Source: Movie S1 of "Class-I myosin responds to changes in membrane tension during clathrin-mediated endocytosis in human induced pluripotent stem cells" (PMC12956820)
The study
The authors tag endocytic proteins at their own genes in human stem cells (WTC10 line), film them live at the plasma membrane, and test what the class-I myosin Myosin1E (Myo1E), an actin-based motor that can also bind membrane, does in endocytosis under different conditions.

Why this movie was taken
It is part of the basic description of the triple-tagged line, in cells with a wild-type background and no treatment. Four panels show the same field. Left to right: AP2-RFP (endocytic coat marker), Dnm2-GFP (dynamin2, the vesicle scission factor) and Myo1E-JF635 (HaloTag with a far-red dye), each in grey, then the merge with AP2 magenta, Dnm2 green and Myo1E cyan. TIRF microscopy lights only a thin layer at the bottom of the cells. One frame per second for 5 min, played at 10 frames per second; clock (min:s) and 5 µm scale bar in the merge panel. The file contains repeated frames.

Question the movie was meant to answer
Where and when does Myo1E appear at the cell membrane, relative to AP2 and Dnm2?

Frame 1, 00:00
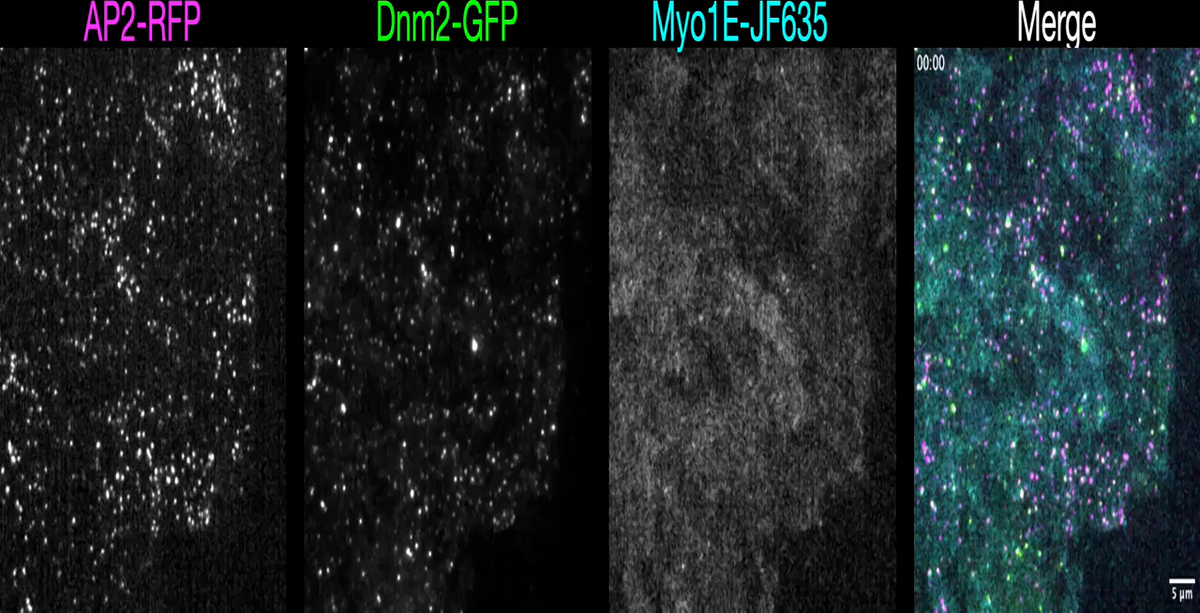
The ventral membrane of these stem cells is taking up cargo at many clathrin-coated pits at once, each on its own schedule. AP2 links clathrin to cargo and to PI(4,5)P2 in the inner leaflet, so each AP2 spot marks a coat. From other work, a pit typically matures over tens of seconds to a couple of minutes; dynamin2 then accumulates at the narrowing neck and cuts it, often with help from branched Arp2/3 actin. Myo1E binds membrane through its tail and actin through its motor, so it could anchor or push that actin, or help recruit the assembly machinery. The movie asks whether it arrives with the coat or only near scission, and whether it goes to every pit.

Here AP2 spots are scattered to the cell margin, crowded in some patches. Many lack obvious Dnm2 and are probably earlier pits, while those with both are probably later ones. A few bright Dnm2 spots have little AP2; these may be coats being lost or dynamin2 on other structures. Myo1E is mostly a diffuse haze with broad bands and few distinct spots, suggesting a large cytosolic or loosely membrane-bound pool, with little concentrated at pits at any instant. One frame cannot give the order of arrival.

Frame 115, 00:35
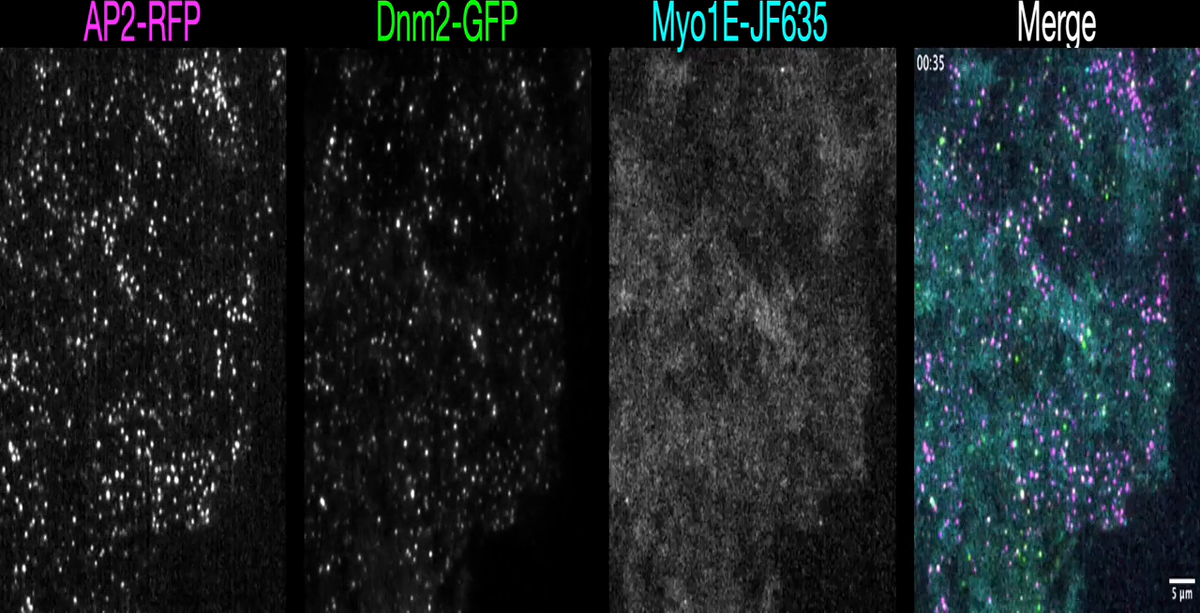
Pits are turning over one by one while the overall layout of coats holds. Over 35 s, AP2 keeps its crowded patches and most of its clusters (about three quarters of the spots outlast such an interval), so many coats are still assembling, or are long-lived. Dynamin2 is reshuffled more: about half of its spots have gone and others have appeared. That fits late recruitment at individual necks.

The brightest, AP2-poor Dnm2 focus, at the end of the Myo1E band, stays for about half a minute and then dims. It is more likely a cluster or another dynamin-bearing structure than a single scission burst. A small Myo1E focus sits on it for the first 20 s, and a neighbouring Dnm2 spot that lights up at about 10 s carries one from about 20 to 30 s.

Most Myo1E stays diffuse, but some collects at coats that already hold dynamin2. In the lower cell area, a site with AP2 and Dnm2 from the start shows almost no Myo1E at first, then gains it from about 6 s and keeps it through 35 s. There, Myo1E joins after both partners, and for much longer than a flicker. The band itself persists, perhaps as actin-rich cortex or closer membrane contact.

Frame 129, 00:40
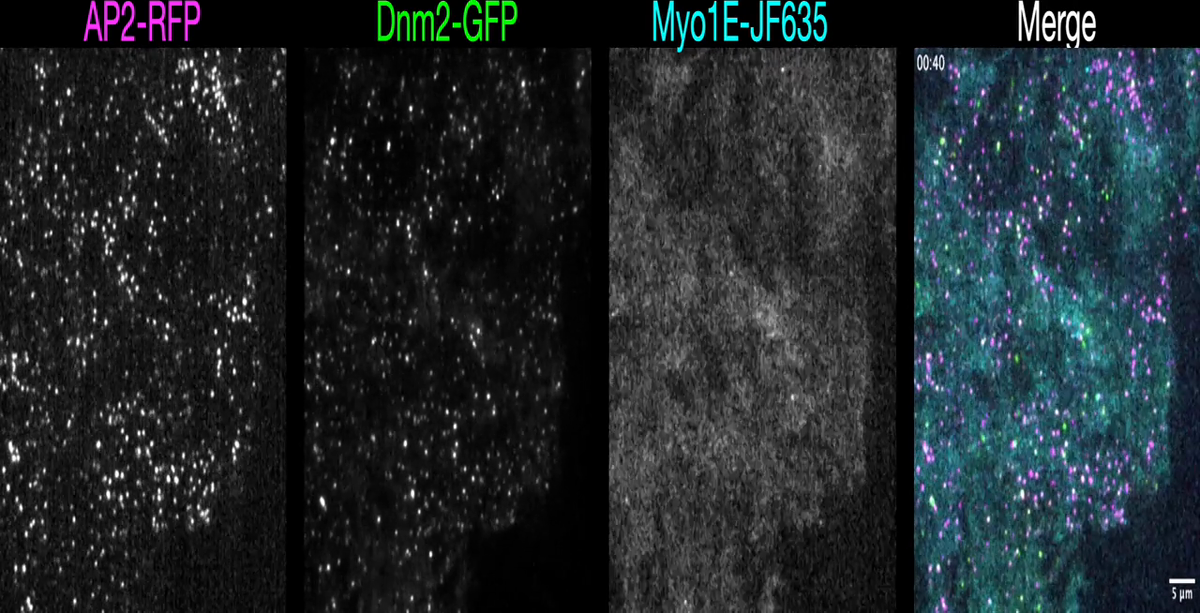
The coats barely progress in five seconds, while dynamin2 keeps changing on its faster schedule. AP2 keeps nearly the same clusters, as expected if most pits need tens of seconds to mature. The Dnm2 foci at the end of the Myo1E band fade further, and a few others dim, while many bright ones persist. Fading could mean dynamin2 disassembling after scission, or a structure moving deeper out of the TIRF layer; without a matched AP2 loss, these frames cannot say which.

Myo1E gives a slightly clearer signal: a small focus just beyond the band's end stands out by 39 s and is still there at 40 s, close to Dnm2 signal. That is compatible with local Myo1E recruitment to a late pit, perhaps on newly built branched actin, but one faint spot above a strong haze does not establish the order. The band persists, so it probably reflects regional cortex or membrane contact rather than one endocytic event.

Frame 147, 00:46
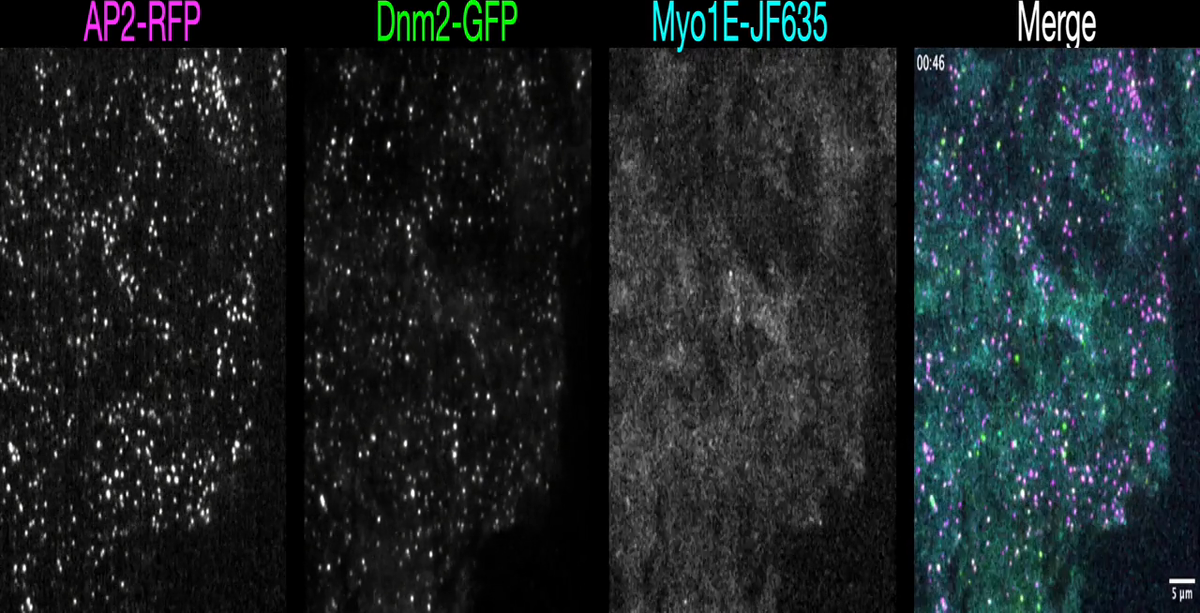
Individual endocytic sites change here while the coat population stays put. AP2 keeps nearly all its clusters, again as expected of coats that outlast six seconds. At the end of the Myo1E band, dynamin2 continues to weaken while nearby AP2 spots remain. That argues against reading this fading simply as coats leaving in completed vesicles; dynamin2 may be dispersing from a cluster or failing to stay at these sites.

Myo1E holds at particular sites rather than only flickering over its haze. The focus beyond the band's end is dimmer but still there at 46 s, on a Dnm2 spot with weak AP2. Another, at the opposite end of the band, lies on a coat in a row of AP2 spots and brightens around 42 to 46 s. It has been there, with one gap around 32 s, since the start, and that coat carries a Dnm2 signal about twice that of an ordinary spot. Both foci therefore sit where dynamin2 is already present, which fits Myo1E binding at established sites rather than at new coats. The Dnm2 haze brightens broadly, probably through a change in focus or display rather than membrane recruitment.

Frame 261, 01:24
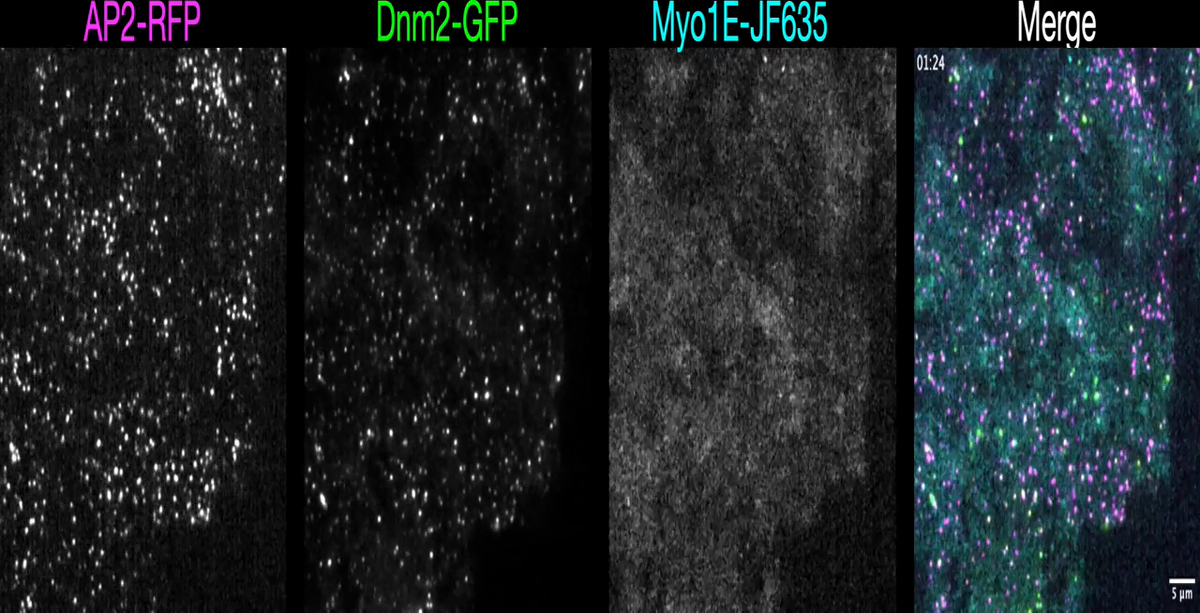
Myo1E stays for tens of seconds at a few coats that hold dynamin2, so it is not only a brief visitor. On the elongated Dnm2 structure in the lower cell area, which also carries AP2, Myo1E is present throughout this interval and strengthens after the dynamin2 has spread along it. Another coat in the crowded lower patch holds Myo1E from about 0:45; its dynamin2 drops by about a third at 1:15 to 1:20 while AP2 does not change. These are more likely clustered or slow coats than single scission bursts.

Below the band, shorter events also pair the two proteins. A Dnm2 spot that rises from about 0:40 carries Myo1E from 0:46 to 1:01 and is itself gone about 20 s later; two neighbouring Dnm2 spots both gain Myo1E from about 1:10. In each case dynamin2 is there before Myo1E becomes distinct. Transient branched actin could be what Myo1E then binds, but no actin is labelled.

The Myo1E focus on the AP2 row has gone. AP2 still occupies the same rows and patches, with individual spots gained and lost within them.

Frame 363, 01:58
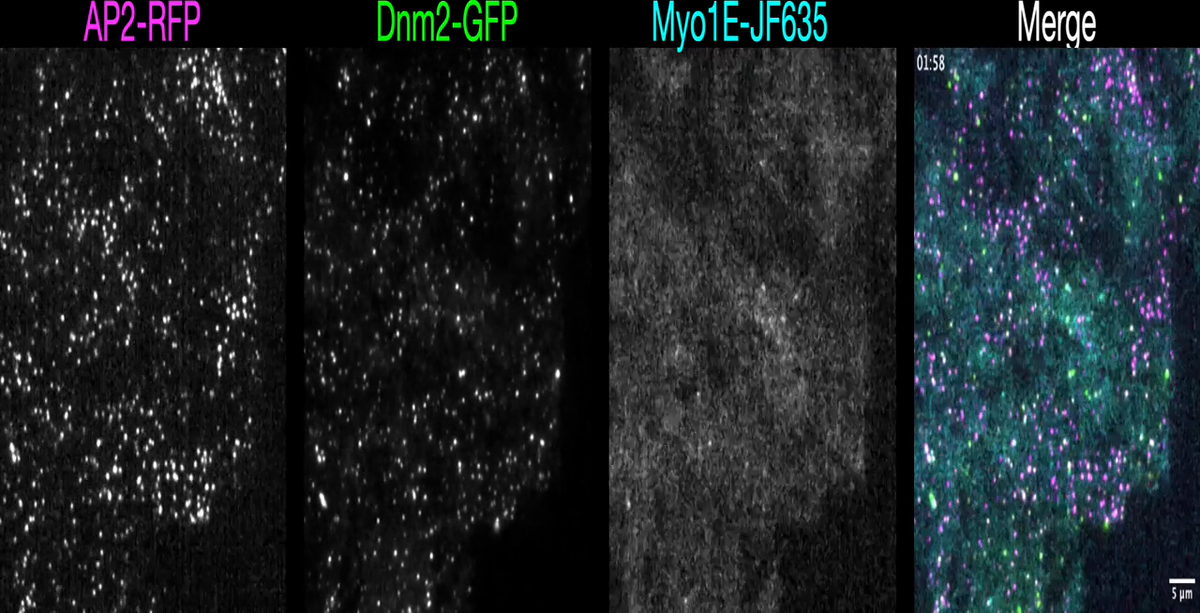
Myo1E now gathers at several small points within its band at once, rather than at one isolated focus. These foci are hard to pick out at 01:52 but distinct at 01:58, so they form within about six seconds. At least two lie close to Dnm2 spots with comparatively little AP2. This suggests Myo1E enrichment at late sites, where dynamin2 is present and the coat may be shrinking, perhaps on a burst of branched actin. It could also reflect a local cortical actin patch that holds both proteins. Dynamin2 is already present near the band beforehand, but the sampling is too coarse to say which arrives first at a given site.

Elsewhere, most AP2 clusters keep their places while individual spots turn over. Some AP2-poor Dnm2 foci in the lower cell area fade gradually over tens of seconds, whereas the elongated structure and a bright focus at the cell margin persist. Such long lifetimes still argue against single scission events.

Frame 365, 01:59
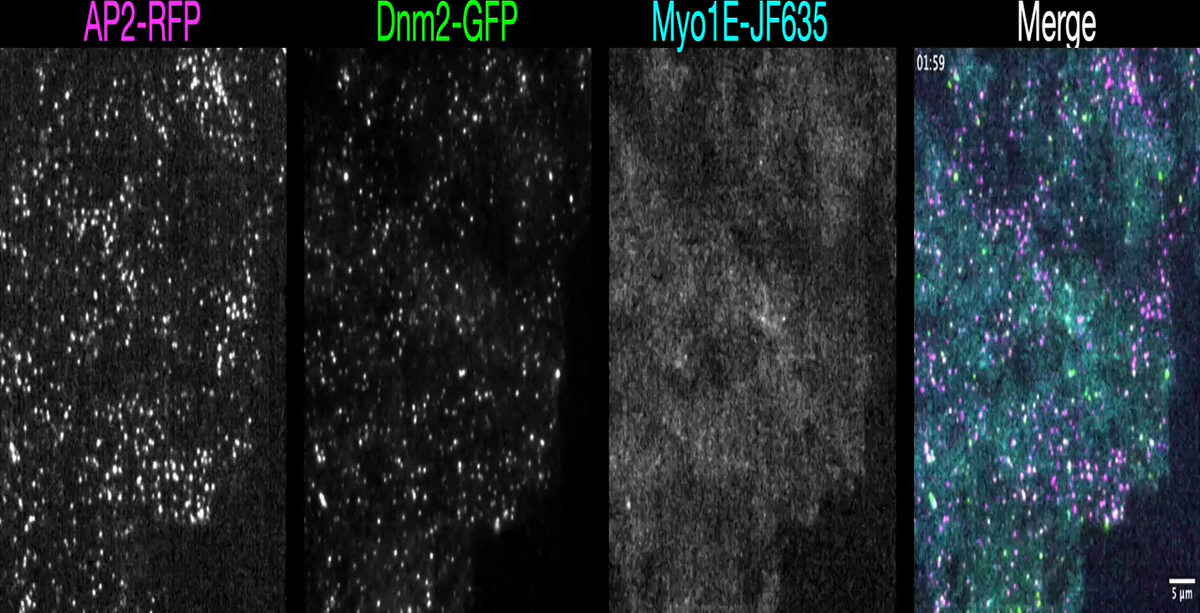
Over one second the coats, necks and Myo1E foci all hold. AP2 and Dnm2 keep almost every spot, as expected when coat assembly takes tens of seconds and dynamin2 recruitment several seconds.

The small Myo1E foci in the band, which became distinct over the preceding few seconds, are still there: the one beside a spot carrying AP2, one at the band's edge near faint Dnm2, and one on a brighter Dnm2 spot that also carries AP2. Their brightness varies from second to second by about as much as the dim Myo1E signal does everywhere, so no site can be said to gain or lose the motor in this step. This means that Myo1E stays at a given place for longer than a second, as expected if it is held by a local actin patch or membrane partners.

Some foci lie next to AP2, so the earlier link between Myo1E and AP2-poor late sites does not hold for every focus. Dnm2 shows no matching change, and the order of arrival remains open at these sites.

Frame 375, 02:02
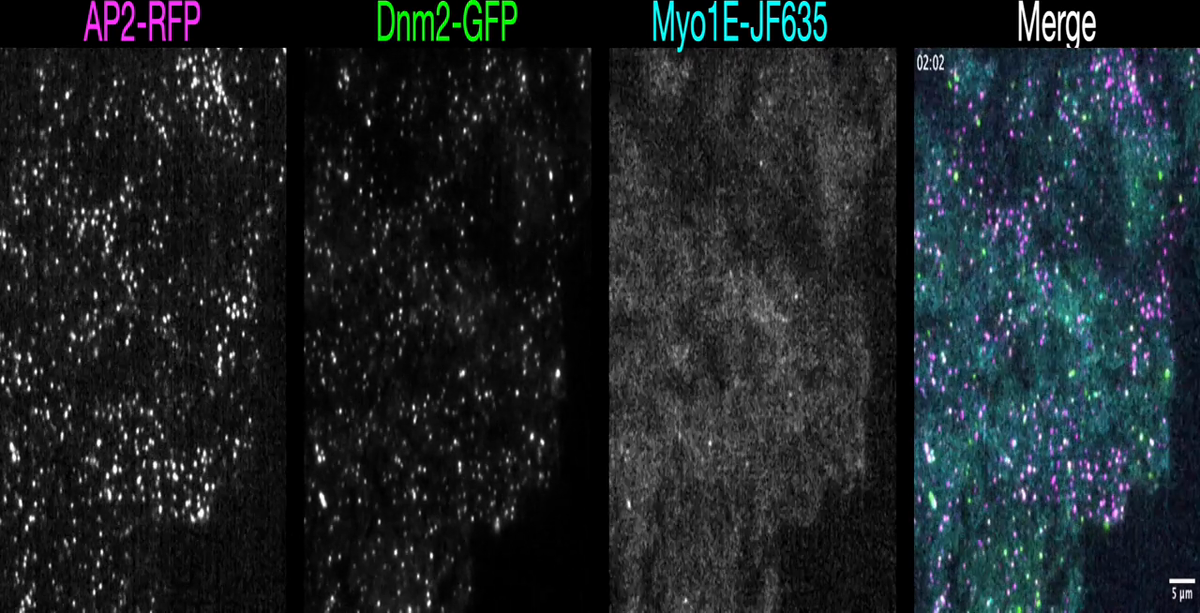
Myo1E keeps hold of the same few sites over these three seconds. The focus beside the AP2 spot is still distinct at 02:02, and so is the one on the brighter Dnm2 spot. The focus at the band's edge dips for a second or two and is clear again by 02:02; it has been there since about 01:55, so this is its signal recovering, not a new site. Separate foci persisting for several seconds still fit independent actin patches or membrane partners.

At the band's edge, faint Dnm2 with very little AP2 was present well before Myo1E became distinct. That hints that Myo1E joins a place that already holds dynamin2, although so weak a Dnm2 signal need not mark an ordinary pit.

A stronger and steadier Myo1E spot sits on the persistent elongated Dnm2 structure, which also carries AP2. It is probably a stalled or clustered coat, so Myo1E is not confined to brief events. Elsewhere AP2 and Dnm2 barely change, as expected over three seconds.

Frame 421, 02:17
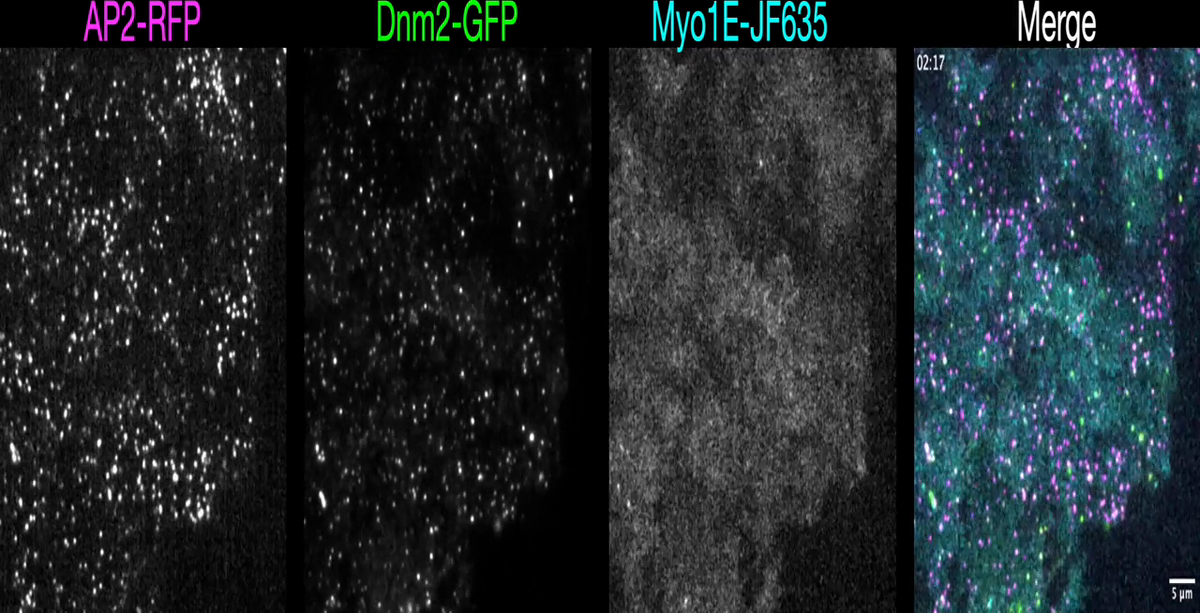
Myo1E is retained at a slow coat while it comes and goes at smaller sites. On the elongated structure, Myo1E stays strong through 02:17 and is at its brightest of the movie so far, together with AP2 and Dnm2. It has now been there for about two minutes, so a site where coat and dynamin2 both persist can hold Myo1E for as long as they do. From other work, branched actin favours stalled, long-lived pits in stem cells [PMC9217951], which would fit, though no actin is labelled here.

The smaller foci are briefer. The one at the band's edge lasts until about 02:11, roughly 15 s in all, and the focus beside the AP2 spot fades by about 02:07. One in the upper Myo1E-rich area appears at about 02:01, is brightest near 02:05 and is gone by 02:09, with neither AP2 nor Dnm2, so not every focus marks a pit. The diffuse band outlasts them all, so it probably reflects a separate cortical or membrane-bound pool.

The long-lived Dnm2 focus at the cell margin dims after 02:09, and its weak AP2 fades over the same seconds, with no Myo1E above background. Dynamin2 sites can therefore come to an end without visible Myo1E.

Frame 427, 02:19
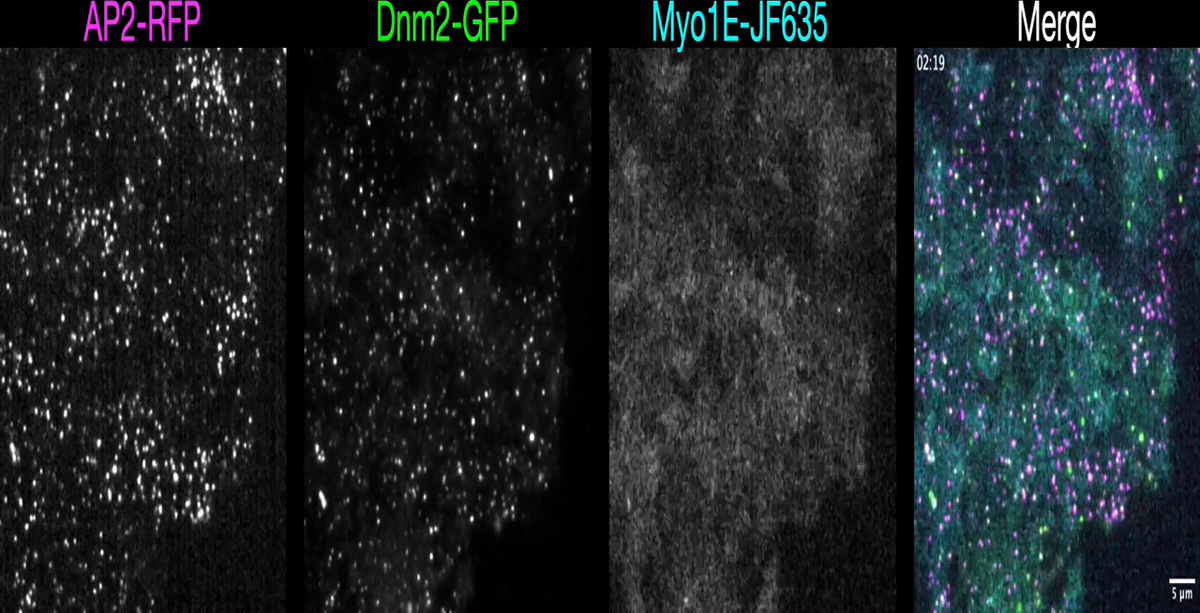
Little changes at the coats in two seconds. AP2 keeps its crowded patches and rows, and nearly every Dnm2 spot persists, including the elongated structure that carries AP2 and still holds Myo1E. This is expected if coats mature over tens of seconds and dynamin2 stays at a neck for several seconds or more.

Myo1E remains mostly a diffuse pool, densest in the central band. A small Myo1E focus in the Myo1E-sparse region above the band, distinct at 02:17, seems weaker for a second but stays at its place, where it has been since about 01:55. Neither AP2 nor Dnm2 marks it, so Myo1E can gather for tens of seconds at something other than a dynamin2-bearing pit, perhaps a small actin structure. The broad fall in Myo1E contrast and rise in Dnm2 haze span much of the cell while the Dnm2 spots stay put, so they more likely reflect focus or display than myosin leaving the membrane as dynamin2 binds. The order of arrival remains unresolved at most sites.

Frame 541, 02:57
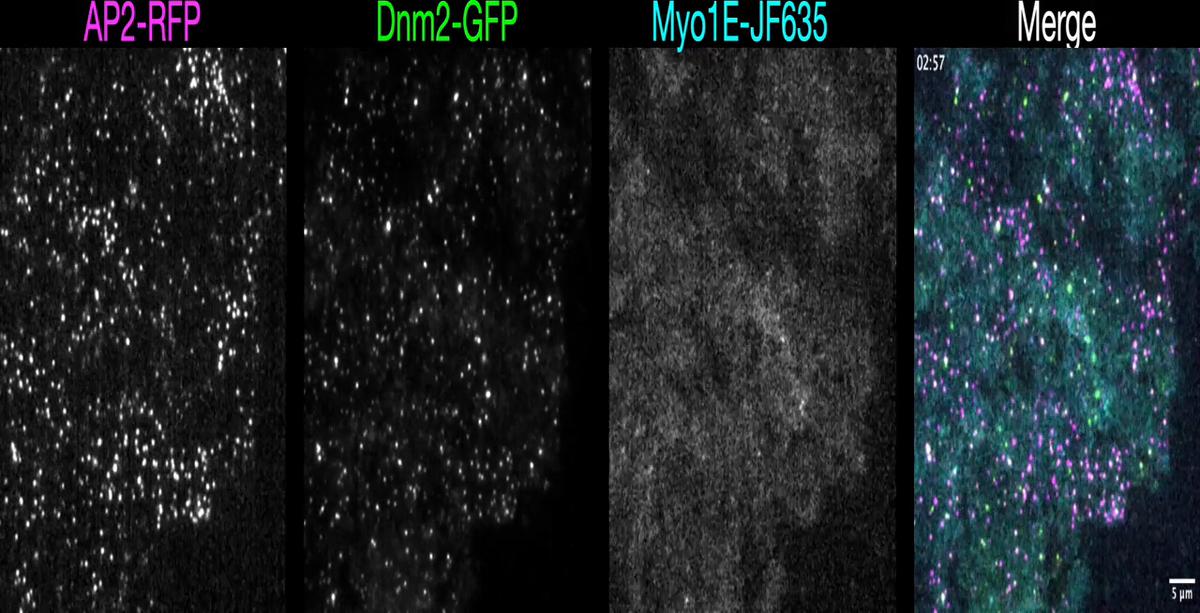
A slow coat now loses Myo1E and then dynamin2, while its AP2 stays. On the elongated structure, Myo1E weakens from about 02:25 and is nearly gone by 02:45; Dnm2 collapses between about 02:44 and 02:49, and AP2 does not change. The site is therefore dismantling its late machinery without losing the coat, either after a vesicle leaves part of the coat behind or without scission. A Dnm2 focus near the cell margin also weakens sharply after 02:32, with no AP2 or Myo1E.

The order differs at an AP2 spot just above the band. Myo1E gathers there from about 02:23 to 02:45 while Dnm2 is modest, and Dnm2 roughly doubles only from about 02:40. Myo1E can thus precede a dynamin2 rise at a coat that already holds some dynamin2.

At the band's lower end, a Myo1E patch is bright by 02:57. It lies about 2 µm from a long-lived, AP2-poor Dnm2 spot and shows almost no Dnm2 of its own, so it is better read as a cortical patch than as Myo1E joining that spot. The Dnm2 spot itself carries a dimmer Myo1E focus from about 02:37. Another AP2-poor Dnm2 spot, midway along the band, brightens from about 02:40 to 02:57. AP2 clusters mostly hold their places.

